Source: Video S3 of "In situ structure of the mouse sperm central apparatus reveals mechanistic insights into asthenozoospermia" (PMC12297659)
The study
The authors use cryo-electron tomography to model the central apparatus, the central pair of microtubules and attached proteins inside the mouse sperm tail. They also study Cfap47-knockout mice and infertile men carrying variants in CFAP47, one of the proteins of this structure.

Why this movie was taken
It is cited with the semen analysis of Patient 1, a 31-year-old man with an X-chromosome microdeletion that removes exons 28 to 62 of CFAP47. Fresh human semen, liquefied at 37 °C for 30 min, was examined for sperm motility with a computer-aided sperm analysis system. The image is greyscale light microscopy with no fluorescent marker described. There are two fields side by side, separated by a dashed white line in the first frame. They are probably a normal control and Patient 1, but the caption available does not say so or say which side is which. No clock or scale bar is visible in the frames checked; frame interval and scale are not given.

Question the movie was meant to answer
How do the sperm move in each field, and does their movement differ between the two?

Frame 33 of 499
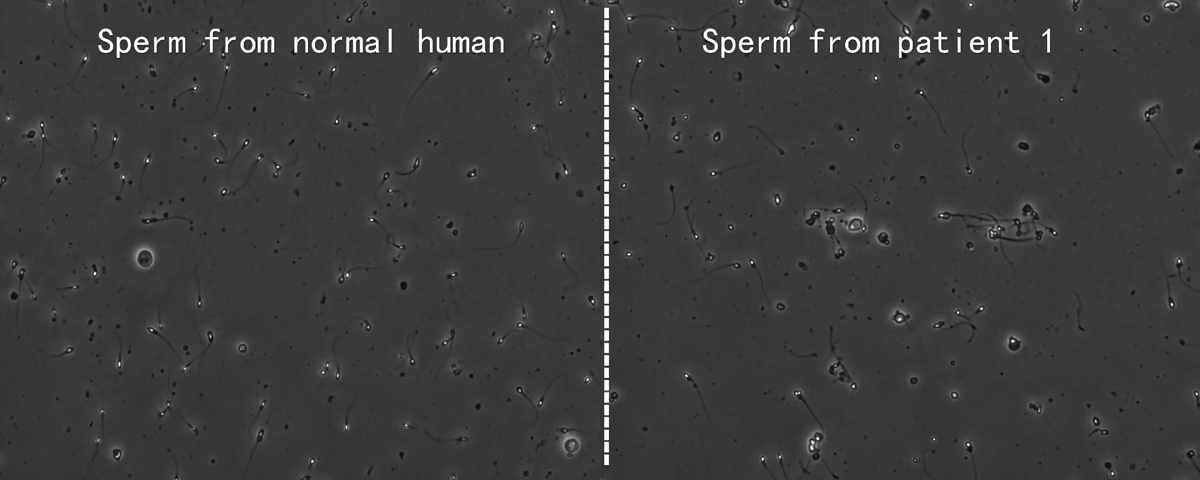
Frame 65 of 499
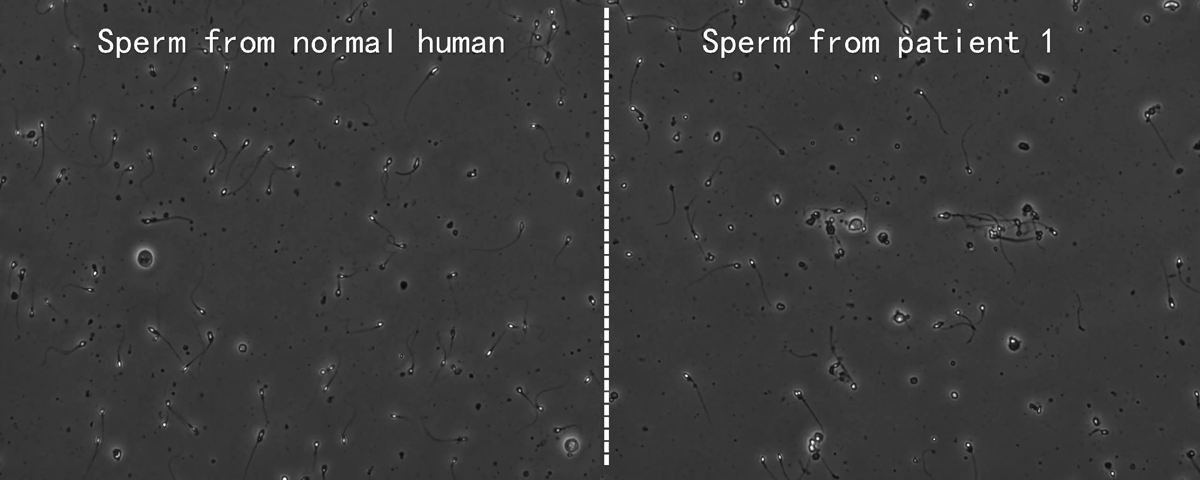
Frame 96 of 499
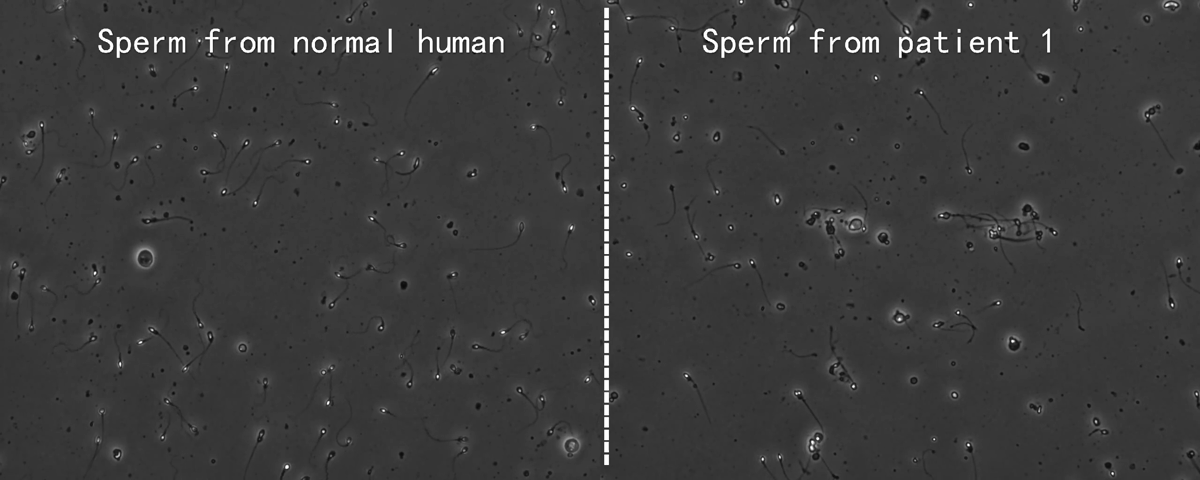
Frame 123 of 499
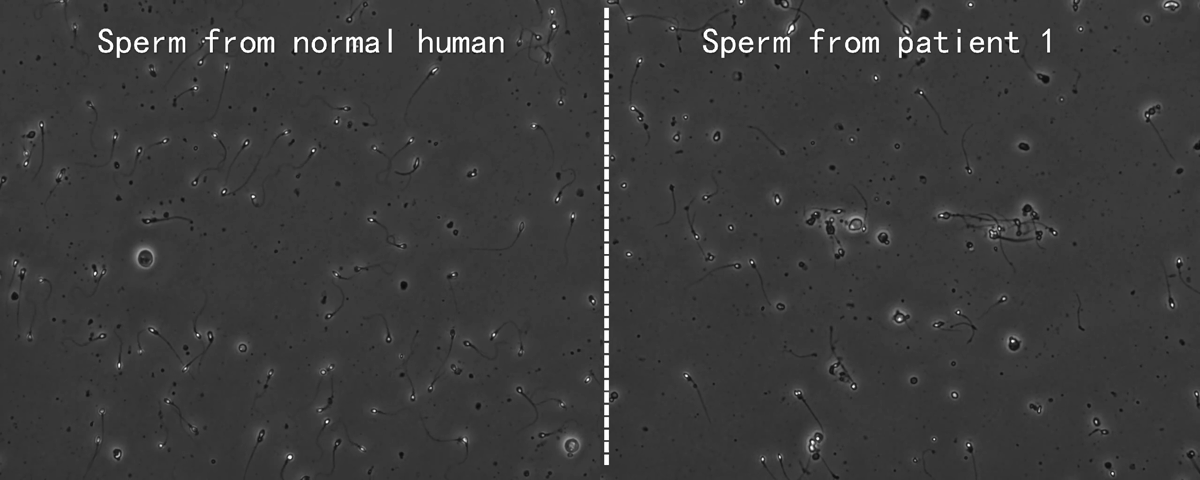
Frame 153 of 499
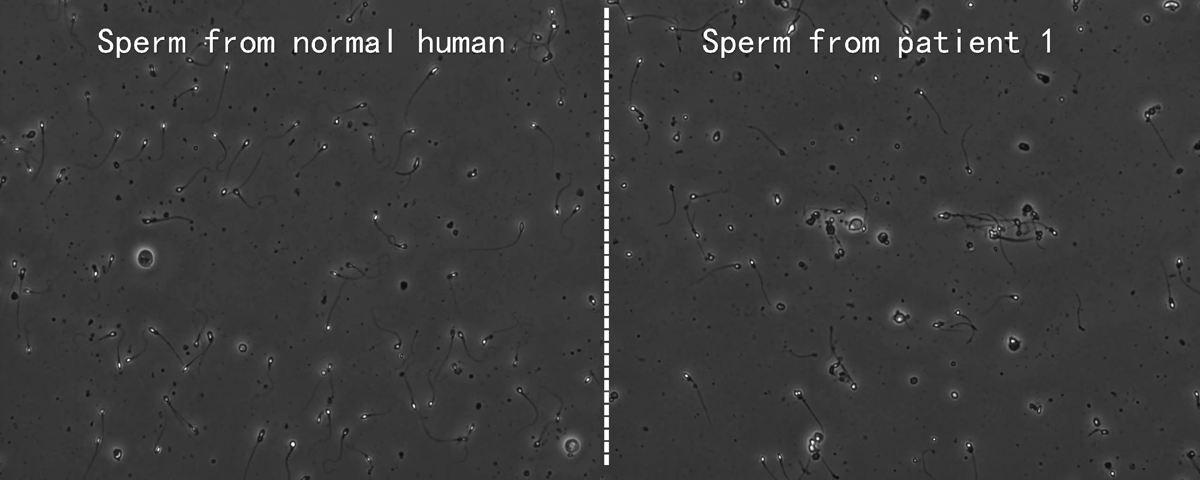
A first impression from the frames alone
Patient motility looks all-or-none, and its two survivors swim in two different modes. Seen: two sperm swim throughout, one in a long nearly straight run and one in a repeated circle, each about as fast as a typical control swimmer. Nearly all others show no beat even in place. Known: all his sperm that carry his X share the deletion, while Y-bearing sperm have no X, but germ cells share products through cytoplasmic bridges. Inference: a uniform deletion giving near-complete stillness in most cells and ordinary pace in two suggests a threshold, such as how stably the central apparatus assembled in each tail, rather than uniformly weak beating. Death or ATP loss could also produce two classes.

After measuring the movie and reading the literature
Two normal-paced swimmers among still patient sperm
In this short clip 2 of about 43 sperm from a man lacking most of CFAP47 swim at about the pace of typical control sperm while about 41 stay in place, but the paper's own counts include slow and in-place movers, so the clip does not show that his sperm motility is all-or-none.

The claim of all-or-none motility needed many tracked sperm, a viability stain and structural imaging of moving and still cells. None can be done on this clip, and the paper's population counts go against it.

What is seen is as the first reader said. Of about 43 sperm in the patient field, 2 travel. Over frames 27-497 both keep a curvilinear speed of 0.79 px/frame and an average-path speed of 0.38-0.39; control medians are 0.80 and 0.40. Their head wobble is also typical. One runs roughly straight, the other makes about 1.9 laps of a 14-pixel circle. The 41 others have a median fast head jitter of 0.03 px, and an added 0.1 px wobble was recovered in all of them. Fourteen tail kymographs show no regular beat by eye, while some control sperm in place show a clear one. Some measurements cut the other way: 4 of 41 heads exceed 0.08 px, several more do so briefly, and one tail moved by 0.48 px rms. One pair was probably pushed by the circler. Compression may hide weak twitches.

Across three samples Patient 1 had 2.4% rapid, 5.3% slow, 7.6% non-progressive and 84.9% immotile sperm, and the waveform drawing shows a moderately reduced and a nearly rigid beat. Intermediate motion therefore exists. This field has fewer feeble movers than those averages predict (P about 0.03), from a count by eye in an unknown choice of field. In the knockout-mouse movie many sperm thrash or pivot in place, and the paper plots a larger non-linear class.

The two paths need no special cause. Control sperm here also circle, some for nearly the whole clip, and in mouse sperm circling goes with not rolling. That explanation is inferred for these two cells.

Why most sperm are still is untested. Other CFAP47 patients had very low vitality, and immotility goes with membrane damage in general, yet some men with axonemal defects have mostly live sperm with almost no progress. Mixed bridge structures in knockout mice are repeats along axonemes and do not sort whole cells.

What is left as new is small: the 2 movers in this one field go at control pace although the paper's mean speeds for this man are lower. Tracking many more sperm with a viability stain would settle it.

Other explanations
These can coexist with the main account. 1. Many still sperm are dead or out of energy (about 35% as a substantial contributor). For: no visible tail beat; two other CFAP47 patients had vitality of 1.0% and 5.8% (PMC10326514, a check, though those figures sit oddly beside 21% and 11% motility); immotility correlates with membrane damage, rho 0.65 in 1159 ejaculates (PMC12028733). Against: that correlation is imperfect, and other axonemal-defect men had 65-72% live sperm with 0-1% progressive (last three columns of Table 1, PMC9981940; assigning them to HYDIN/SPEF2 is my inference). No viability test was found for Patient 1.
2. Threshold in central-apparatus assembly per tail (about 7% as main cause). For: KO mouse structures fall in four classes, 33/10/46/11% (Fig. 5e). Against: these are repeat particles, not cells; patient tails shown as apparently normal 9+2; slow and non-progressive classes exist; KO mouse sperm move in place.
3. Weak beating hidden by compression or frame rate (about 15% for a few sperm). For: compression, brief windows of 0.2 px head motion, tail rms up to 0.48 px. Against: control in-place movement is visible with the same codec.
4. Sticking or tangling of competent sperm (about 10% for a minority). For: two tangles. Against: most still sperm are single and show no whipping tail.

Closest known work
PMC12297659 (opened, source, nearest): same patient; reports mostly immotile sperm with a rapid minority plus slow and non-progressive classes, against all-or-none. Left as new: only that the 2 movers in this clip have control-like pace.
PMC9981940 (opened): HYDIN, SPEF2, RSPH patients; RSPH1 men have mixed immotile, non-progressive and slow sperm, the nearest graded mixture under one genotype; different genes.
PMC10326514 (opened): CFAP47 missense patients with residual motility (A+B 21%, 11%), very low vitality and gross tail defects; no single-cell motion in passages read.
PMC12237681 (opened): CFAP47 patient with immotile sperm and PCD; no motile minority described in passages read.
PMC4354980 (opened): non-rolling mouse sperm circle, rolling ones run straight; same path types without mutation; different species.
PMC12028733 (opened): immotility and membrane damage correlate; not genotype-specific.
PMC7895902 (tried, not in the open collection): first CFAP47 study, known here only through citations.

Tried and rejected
All-or-none as a property of the patient: rejected from Table S5 and Fig. 6f. Two special swimming modes: rejected, control sperm also circle and run. Jiggling near the circler as independent beat: judged passive, roughly once per lap. Beat period: patient 13 and 19 frames, control 10th-90th percentile 12-32, too broad and spectral peaks weak. Kymograph peak ratios: not used, because slow drift raises them in still tails too. Misplaced patient patches in checks: discarded, redone in a check.

